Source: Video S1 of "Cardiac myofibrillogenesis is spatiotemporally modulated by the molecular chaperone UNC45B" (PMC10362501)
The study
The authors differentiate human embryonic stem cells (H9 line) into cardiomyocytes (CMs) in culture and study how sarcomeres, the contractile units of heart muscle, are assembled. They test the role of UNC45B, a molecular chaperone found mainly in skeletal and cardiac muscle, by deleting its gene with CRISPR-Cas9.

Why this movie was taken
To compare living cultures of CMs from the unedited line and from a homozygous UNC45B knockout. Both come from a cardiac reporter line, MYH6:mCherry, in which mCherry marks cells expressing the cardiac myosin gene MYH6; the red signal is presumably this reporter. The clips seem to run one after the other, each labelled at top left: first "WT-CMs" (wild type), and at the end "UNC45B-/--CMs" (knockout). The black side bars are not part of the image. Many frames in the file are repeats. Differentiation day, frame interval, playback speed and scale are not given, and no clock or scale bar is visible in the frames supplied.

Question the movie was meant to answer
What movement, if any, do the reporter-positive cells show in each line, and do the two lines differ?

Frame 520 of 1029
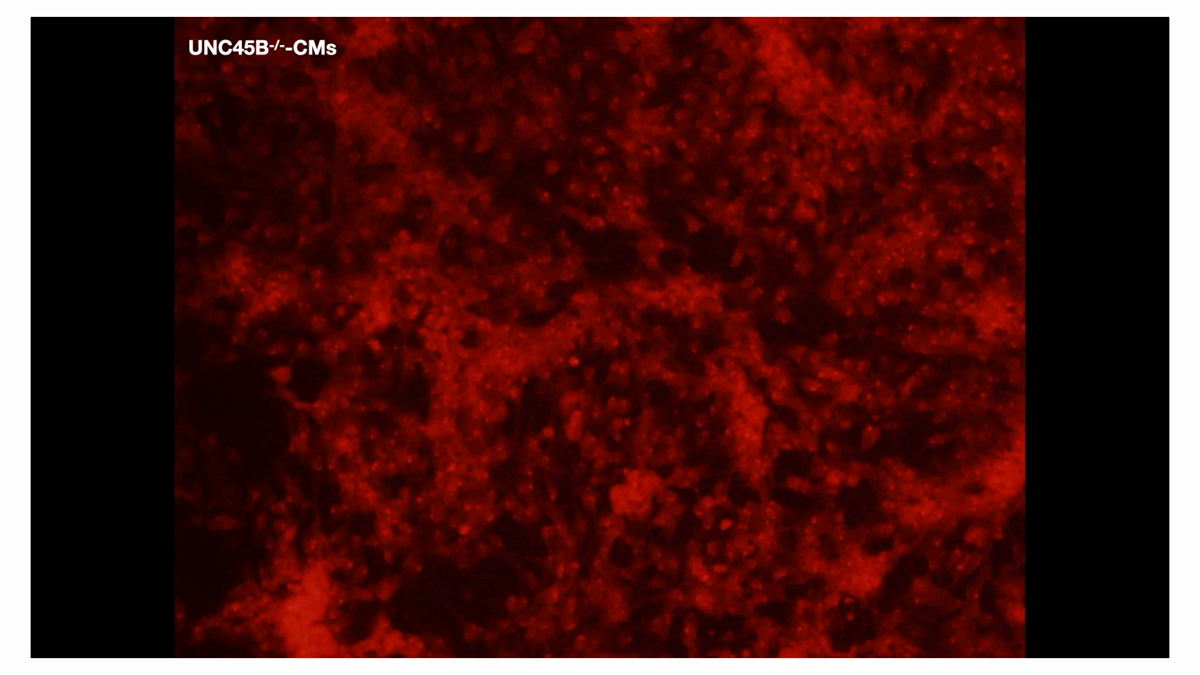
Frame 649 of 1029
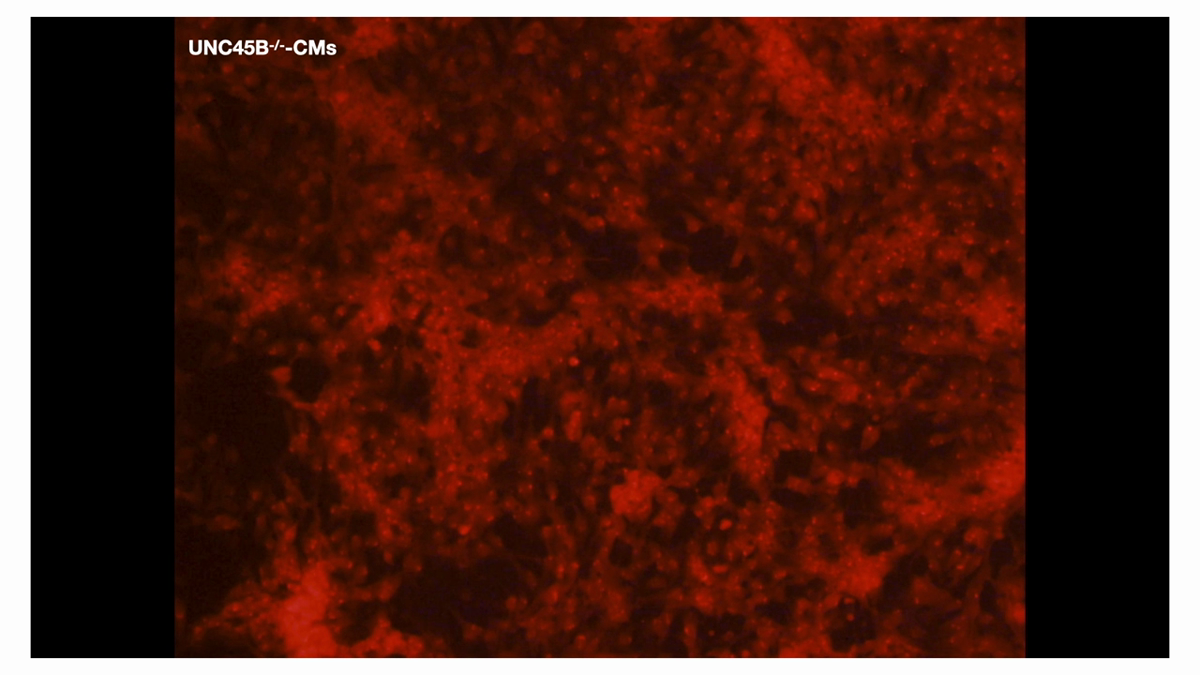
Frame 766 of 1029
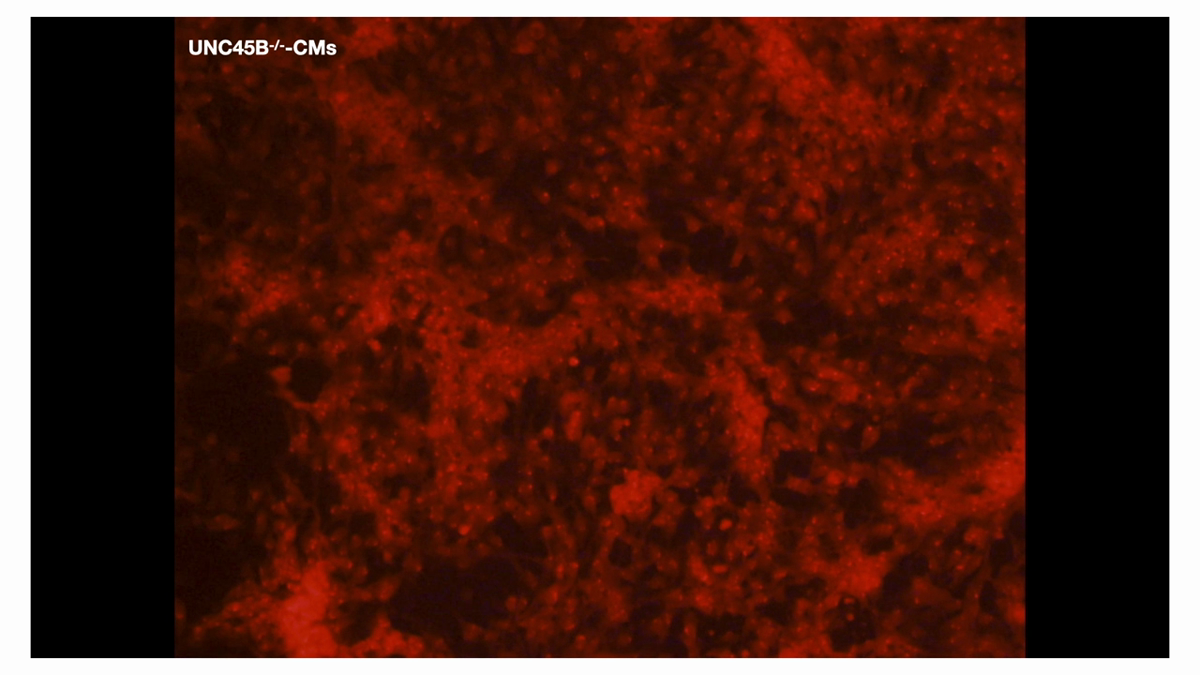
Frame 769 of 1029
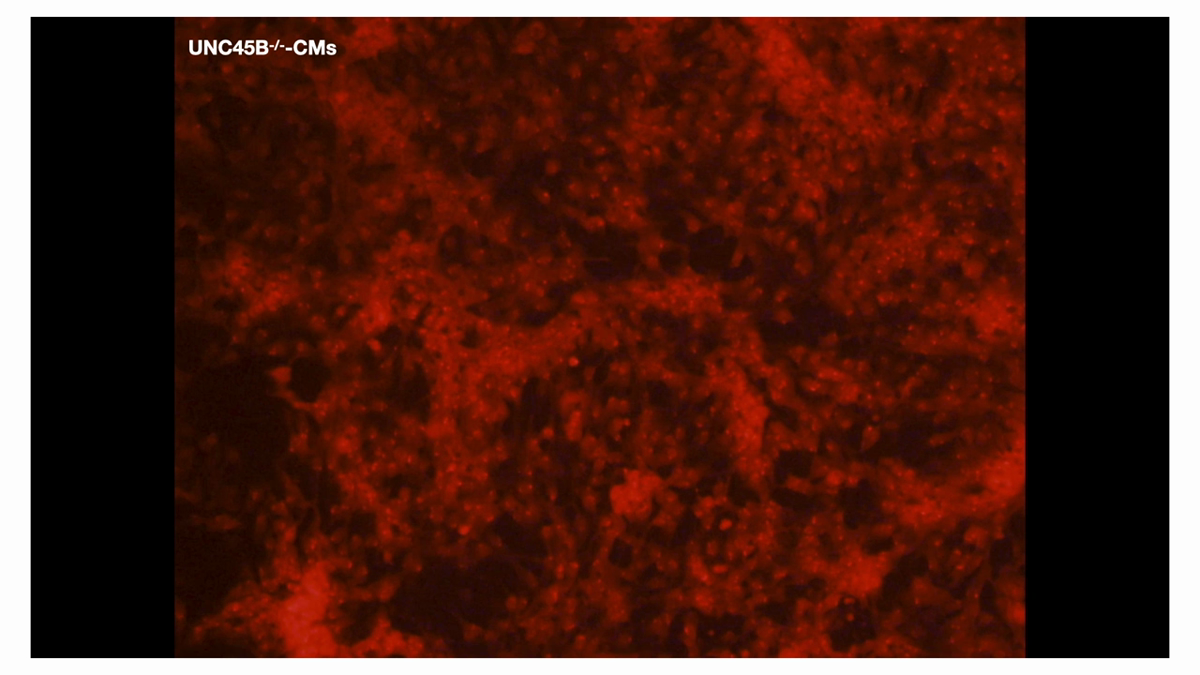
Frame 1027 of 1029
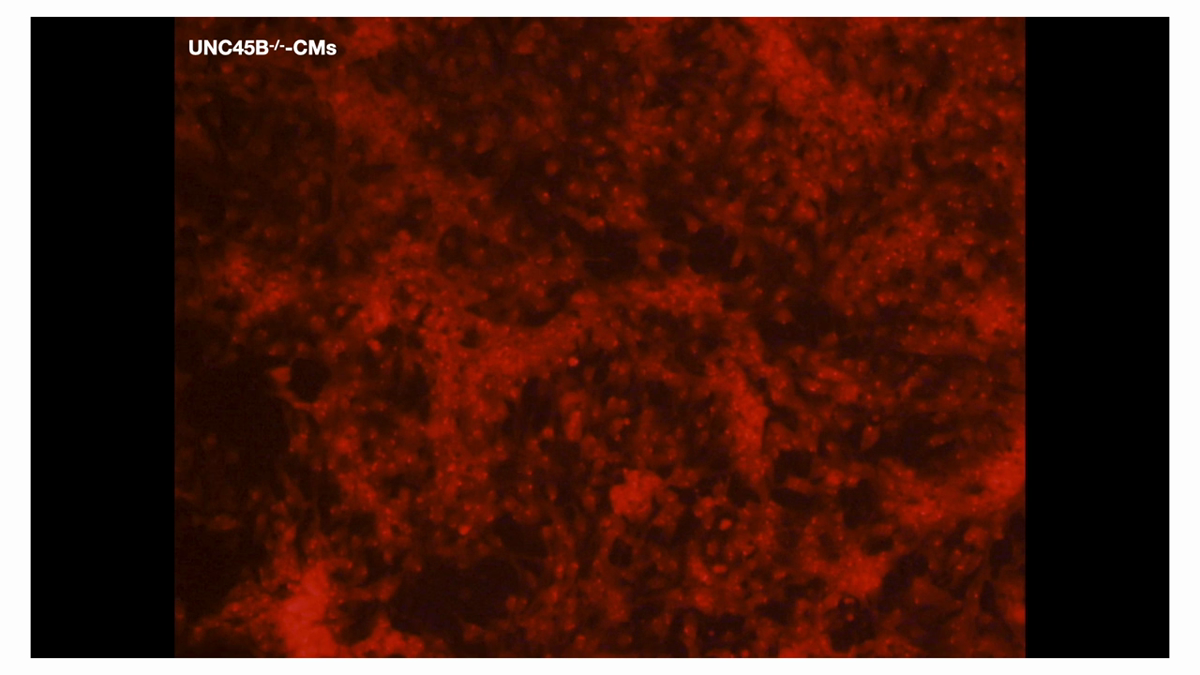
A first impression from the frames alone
Reporter-positive knockout cardiomyocytes lose visible beating completely, with no weak residual rhythm. Seen: knockout cells keep MYH6:mCherry and hold their bands, gaps and single-cell outlines at 557, 649, 766, 880 and 1027. The wild-type sheet contracts about once every 16 frames. The earlier notes found no shared rhythm even at a small fraction of wild-type size. Inference: the loss looks all-or-none, not a graded weakening. The related chaperone UNC45A, if present, would then not support enough sarcomeric myosin for even a small coordinated twitch. Limits: there is one field per line, and stillness does not separate failed force from failed excitation.

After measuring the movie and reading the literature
Heart cells lacking UNC45B show no measurable beat
In the one field filmed, human heart muscle cells without the myosin helper protein UNC45B show no measurable rhythmic movement, although very weak beating cannot be excluded; the paper already says these cells do not contract, and fish and frog mutants behave alike.

What could not be tested comes first: excitation, force, UNC45A levels and further knockout fields are not in these files, and the original uncompressed movie is unavailable. The claim therefore covers one field.

In that field (0 of 1 beating), knockout cardiomyocytes lie still. Wild-type cells (1 of 1 field) shorten together every 15.7 file frames, moving a typical patch 1.48 px rms; knockout patches fluctuate by 0.05 px with no peak at that period and no shared pattern. The same measurement finds the beat when UNC45B is put back (1 of 1 field, 12.6 frames). Planted wild-type motion was recovered at 1% in the decoded images. Planted 0.4 px local twitches were found at 36 of 48 sites, 0.2 px at 19, 0.1 px at none; the real clip shows no excess at the wild-type period.

Three results count against "completely". First, compression: when planted motion was re-coded as video, 10% survived at moderate compression, 3% did not, and strong compression hid 10%. Second, 36 of 648 knockout blocks pass 0.5 px at least once (all wild-type blocks do); the largest is an image edge and another shows no obvious movement when enlarged, but most were not inspected. Third, the whole field shows tiny vertical spikes, about 0.02 px, with a 29.5-frame peak. These look like rigid shifts, perhaps from coding, but the cause is untested. A fair statement is no beat above about 1% in the file, and possibly about 10% or more in the cells.

The best explanation is missing sarcomeres. The paper shows normal differentiation, strongly reduced MYH6 in 2 of 2 clones, perinuclear MYH6 and disordered Z lines and actin; rescue restores sarcomeres and beating. That this alone causes the stillness is inferred. Contraction genes also fall by day 30, so excitation could be affected too.

The observation is the paper's own: these cells "did not exhibit any contractility (Video S1)", or "essentially no contractility" in the abstract. Frog unc45b mutants have no heartbeat. Fish unc45b mutants lack cardiac contraction, and adding loss of unc45a changes nothing visible, so the UNC45A idea has been tested in fish; this film cannot test it in human cells. Partial loss in fly hearts weakens beating, so dependence on dose may be graded.

Only a numerical ceiling for one field is new. I score it low: real, expected and already reported.

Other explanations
1. Cells not excited as the main cause: about 8%; untested; contraction genes are lower at day 30, but sarcomere loss suffices. The next three may coexist with the best explanation. 2. Weak beating erased by compression or below the floor: about 10%; supported as possible by re-coding, which hid 1-3% motion at crf 23 or 30 and 10% at crf 30. 3. Beating elsewhere or intermittently: about 5%; one field only, and the paper gives no field count. 4. Isolated single-cell twitches: about 5%; 0.2 px twitches were missed at 29 of 48 sites and 0.4 px at 12 of 48; 36 of 648 blocks had unexplained excursions >0.5 px, probably noise or edges. 5. Frozen or looped footage: under 1%; grain changes and the field drifts continuously.

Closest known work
Nearest: PMC10362501 (source, opened), same result without quantification. PMC3492250 (opened): zebrafish unc45b mutants lack cardiac contraction and unc45b;unc45a double mutants look identical, which the authors take to rule out redundancy in vivo; same UNC45A question, in fish and for zygotic function only; it also says Unc45a was the better folding chaperone in vitro and is not significantly expressed in heart muscle. PMC2919470 (opened): Xenopus unc45b mutants and morphants have no heartbeat, lose sarcomeric myosin and delay Z-disc formation. PMC3143160 (opened): Drosophila heart knockdown gives reduced contractility and arrhythmia, a graded effect of partial loss. PMC2954953 (listing only): zebrafish knockdown. Left as new: only a numerical ceiling on motion in one field.

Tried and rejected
Beat-frequency search at whole-field and 16, 24, 32, 48 px scale: no wild-type-like rhythm. The 29.5-frame whole-field peak: rigid, about 0.02 px, not pursued to a cause. High-fit blocks at x about 1006-1030 came mainly from the side bar; the box was narrowed. Modes with 18.8- and 48-frame peaks sit in single dark blocks. Largest excursion is an edge block; block (325,790) shows no obvious movement in four enlarged frames. An outlier-frame test gave all zeros, had no positive control, and was not used. One re-coding attempt failed (17), one stopped early (34), one completed (37). Searches for calcium records in non-beating myosin-deficient cells gave no direct test.

